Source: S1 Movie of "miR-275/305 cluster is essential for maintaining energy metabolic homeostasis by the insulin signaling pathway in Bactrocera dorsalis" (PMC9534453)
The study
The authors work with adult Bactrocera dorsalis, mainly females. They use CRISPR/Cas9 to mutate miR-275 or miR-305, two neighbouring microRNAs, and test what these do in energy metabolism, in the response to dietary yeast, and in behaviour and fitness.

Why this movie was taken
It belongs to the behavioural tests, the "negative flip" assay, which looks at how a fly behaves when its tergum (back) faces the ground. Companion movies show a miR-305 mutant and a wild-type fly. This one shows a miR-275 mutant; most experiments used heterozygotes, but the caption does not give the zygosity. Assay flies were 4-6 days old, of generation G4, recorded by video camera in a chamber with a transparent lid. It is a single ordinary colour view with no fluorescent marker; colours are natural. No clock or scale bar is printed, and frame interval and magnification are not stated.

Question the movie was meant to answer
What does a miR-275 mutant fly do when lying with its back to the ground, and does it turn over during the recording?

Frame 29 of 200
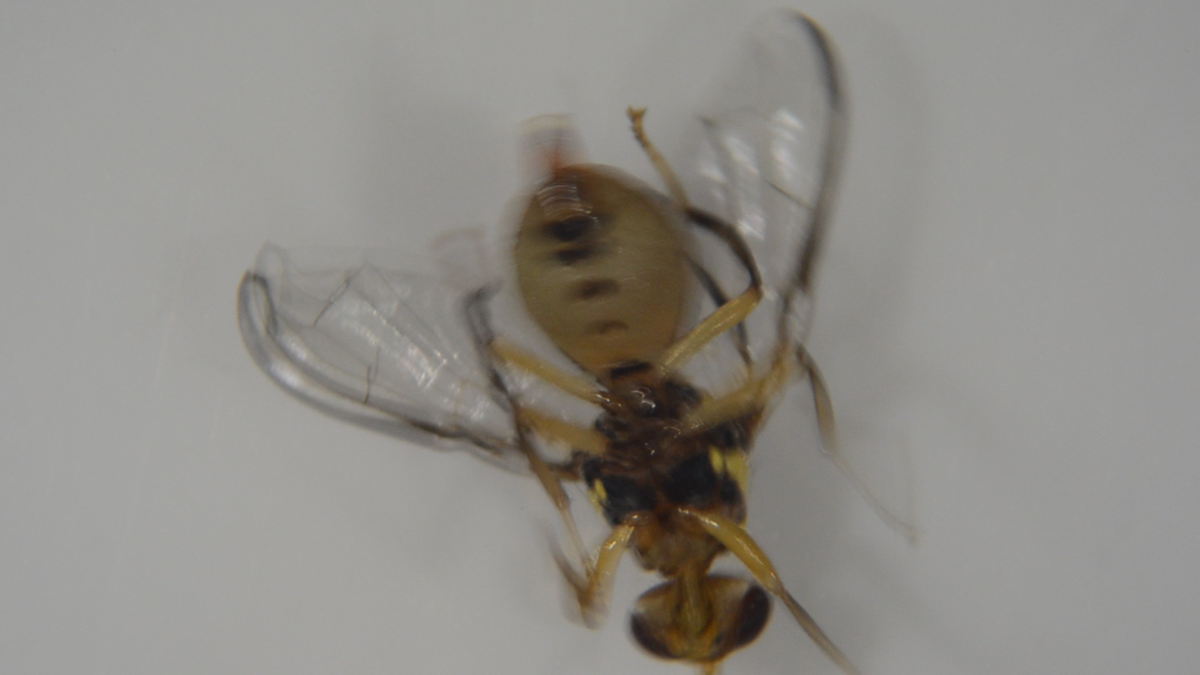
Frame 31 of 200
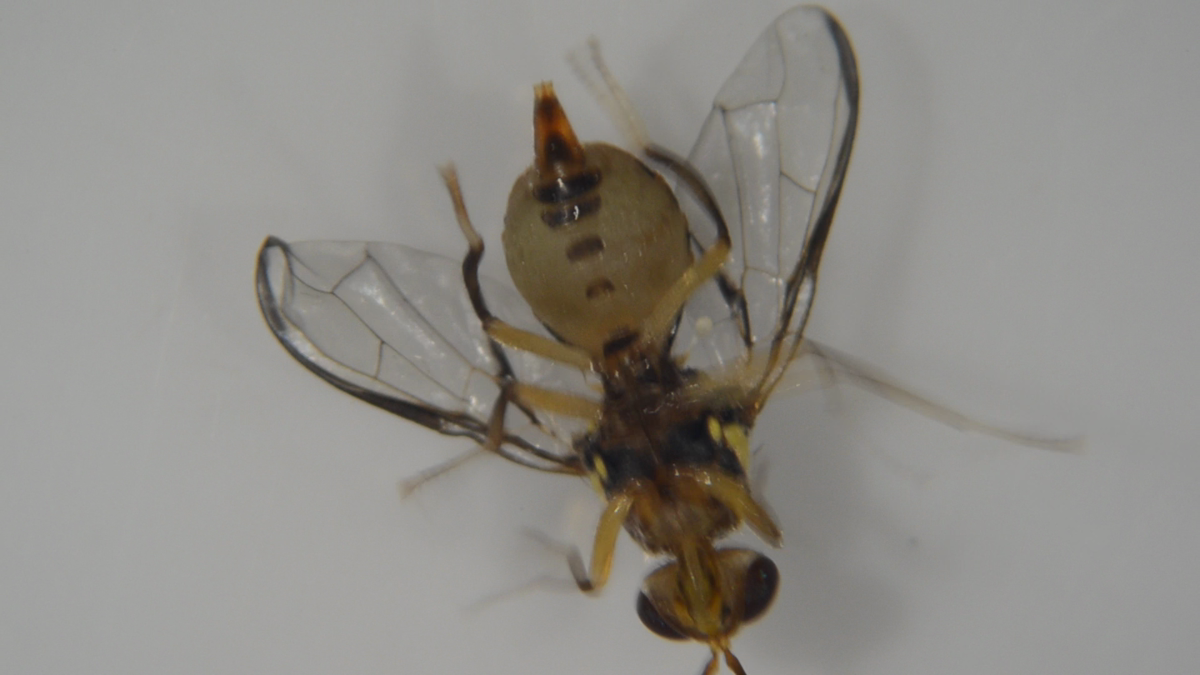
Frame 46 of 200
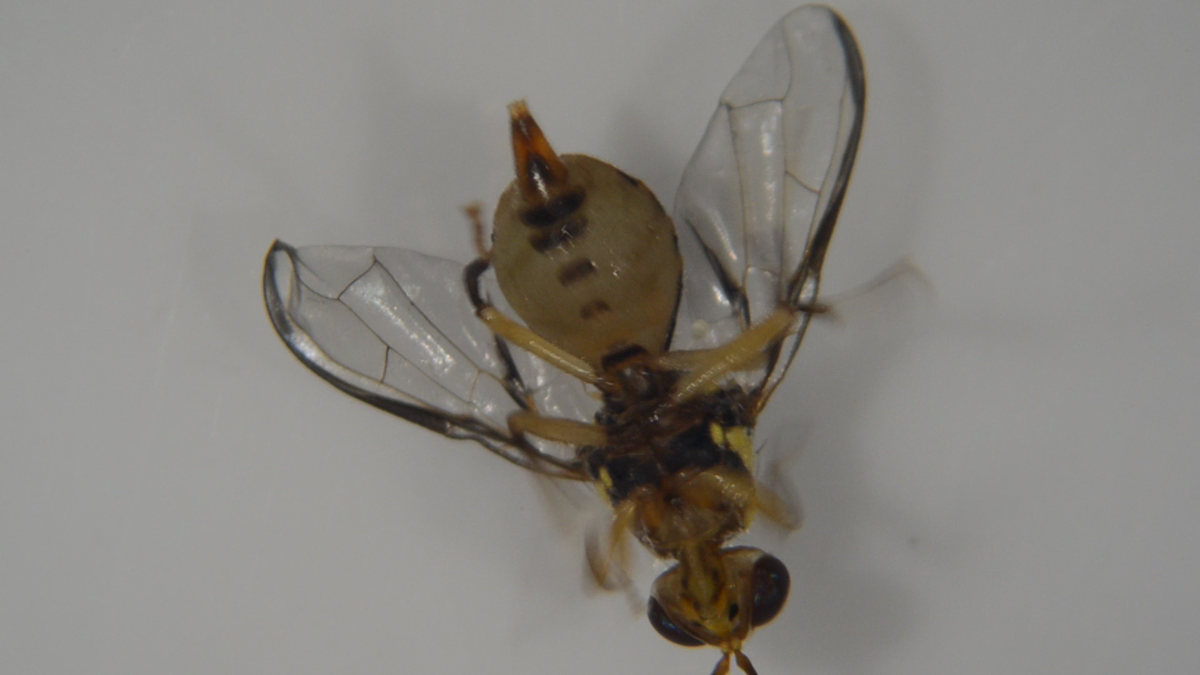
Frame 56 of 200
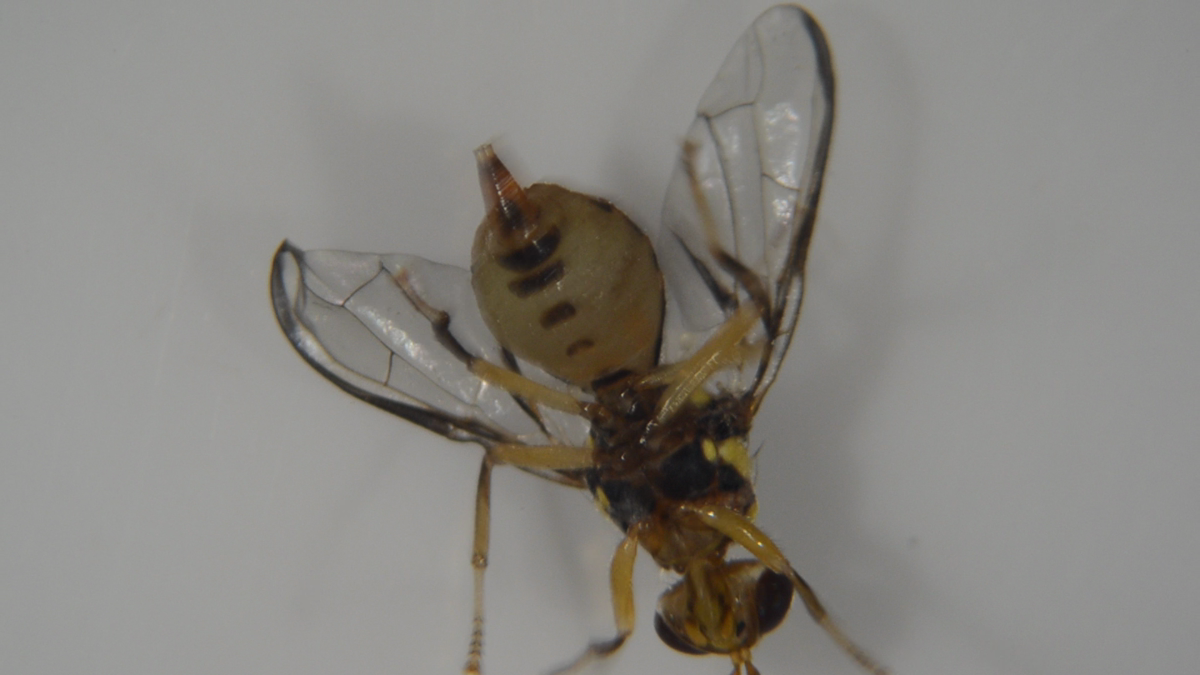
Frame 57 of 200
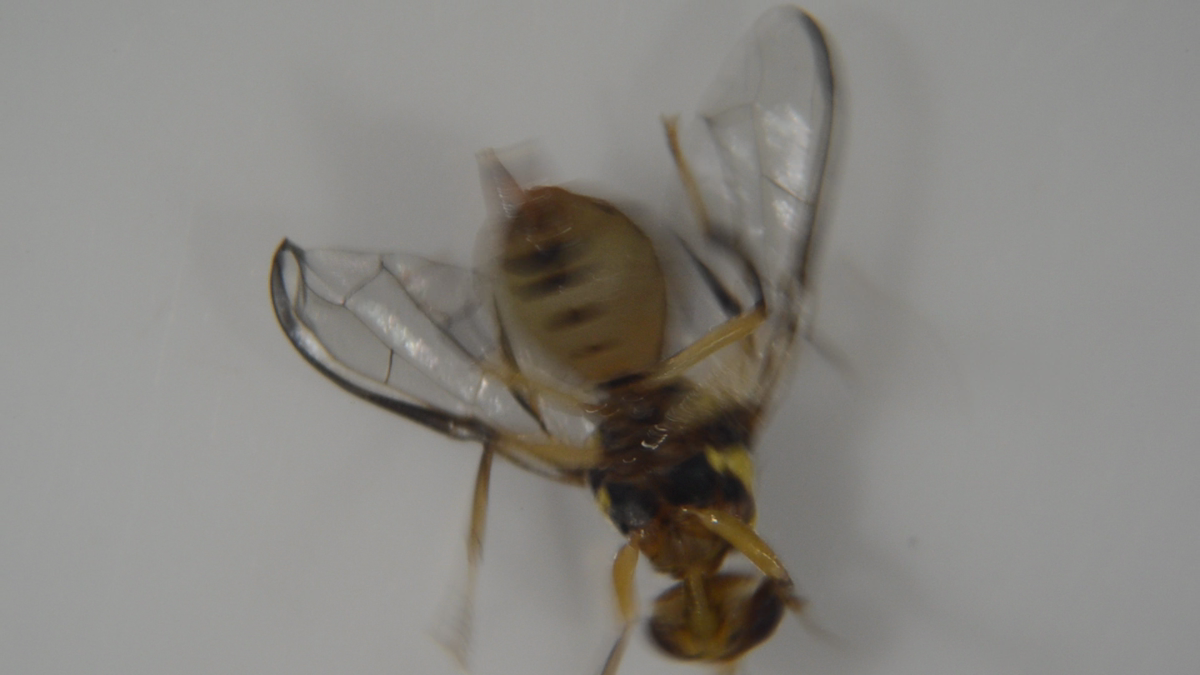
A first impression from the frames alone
Right hind foot stays nearly still while trunk and right wing smear during swings. Seen: at frames 29, 58, 86 and 154 the right hind tarsus stays much sharper than the right wing, and in the first three also sharper than the abdomen. The notes treated this as a possible brief hold in single bursts; its repetition in several is the new point. Inference: the foot may be planted on the floor or pressing through the wing, serving as a pivot that makes the effort yaw. Because the wing moves while the foot does not, simple levering of the wing by the foot does not explain this phase; a wing-hinge movement or the wing slipping under the foot would.

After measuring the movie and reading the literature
Overturned fly's hind foot sometimes stays put
In 3 of about 11 wing-shifting body jerks by one overturned mutant fruit fly, the right hind foot stayed almost fixed for one to about three frames while body and wing moved past it; in one of them the foot bent as if it were gripping the floor.

A fly on its back can turn over only by pushing or pulling on the ground. The first reader suggested that this miR-275 mutant does so with the right hind foot, because the foot looks sharp in four frames where body or wing smear. Whether the foot touches the floor cannot be settled here: there is no side view, and no usable wild-type sequence.

The camera is fixed. Claw tracking confirms three of the four cases. The foot creeps 4-5 px between frames 29 and 30, 8 px between 57 and 58, and 2-5 px per frame from 152 to 154, while the right wing moves 12-26 px per frame. Each hold ends in a flick. In frame 86 the claw actually travels 26-27 px per frame, faster than the wing; it looks sharp because it slides along its own length.

Two counts limit the claim. Over the movie the wing shifts in about 11 bouts, and only three show a clear hold, one being unclear. And a slow foot is common anyway: in quiet stretches with the leg raised, the claw moved 8 px or less in 6 of 23 intervals, against about 4 of 19 when the wing was moving. So repetition of a sharp foot proves nothing by itself.

What still favours contact is the longest hold. From 154 to 156 the tarsus bends almost to a right angle around a nearly fixed tip while the rest of the leg is carried to the right, as a foot held by the floor would do. A standing fly in the wild-type movie shows equally crisp feet below a smeared trunk. I put contact at about 75% for this burst and 60% for all three; a slow foot in the air is the main rival.

'Pivot' does not fit. Abdomen landmarks turn 8-13 degrees about points near the thorax or head, 280-515 px from the foot. The foot is beside the wing, not on it. The wing is mostly carried with the body and turns less, so neither slipping nor an active wing stroke is required. Whether foot force drives the swing is untested, and seven bouts show the wing shifting without a hold.

The paper measures only struggle time; Fig 9 has no behaviour. The miR-305 fly makes no comparable swings. Lanternfly nymphs are known to hold the ground with fairly static hind legs while turning on a body contact point, and cockroaches to flail hind legs in failed attempts. What is left is one likely example in one adult tephritid, a modest addition. Side filming with contact imaging of several mutants and wild types would decide it.

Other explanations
1. Foot in the air, slow or at a stroke turning point: about 35-40% for the set, about 25% for 152-156. For: base rate above, one-interval holds in 2 of 3 bursts. Against: bent tarsus round a fixed tip in 1 of 3.
2. Sharpness from motion along the leg: true for frame 86 and partly 28; excluded by claw displacement for 29-30, 57-58, 152-154.
3. Foot pressing through the wing, or wing slipping under it: in projection the claw is beside the membrane in 3 of 3 holds; possible at 134-135, where the wing is still.
4. Foot as centre of the turn: not supported in 3 of 3.
5. Camera motion: excluded.
6. Consequence of the miR-275 mutation: untestable, one animal, no usable control.

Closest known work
PMC11428466 (opened by keyword passages), the nearest: overturned lanternfly nymphs grasp or stick to the floor, push and pull, and rotate about a body-ground contact point; hind legs used mainly for 'relatively static stabilizing, propelling, or pulling'; failed attempts reported. Same: still hind foot with the turn centred on the body. Differs: wingless nymph, 3D tracking, ground contact established. PMC8315797 (opened by keyword passages): cockroach failed winged righting with leg flailing. PMC10105705 (abstract only): hoverfly aerial righting. Left as new: only a description of a likely similar foot hold in one adult tephritid, without proof of contact; search found no tephritid ground-righting kinematics.

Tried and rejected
SIFT unavailable. Chained thorax tracking drifted and S2 sternite tracking was poor (NCC 0.66), both discarded. Several wing and left-wing fits mislocked. Claw matches at 59, 136, 155 mislocked, replaced by eye. Automatic wing list contains out-and-back mislocks, so the 11 bouts and 19 intervals are eye-corrected and approximate. The claw base-rate track slides along the leg in 9-15, which probably understates how often the raised foot is slow. My earlier 80% for contact was lowered after this test.

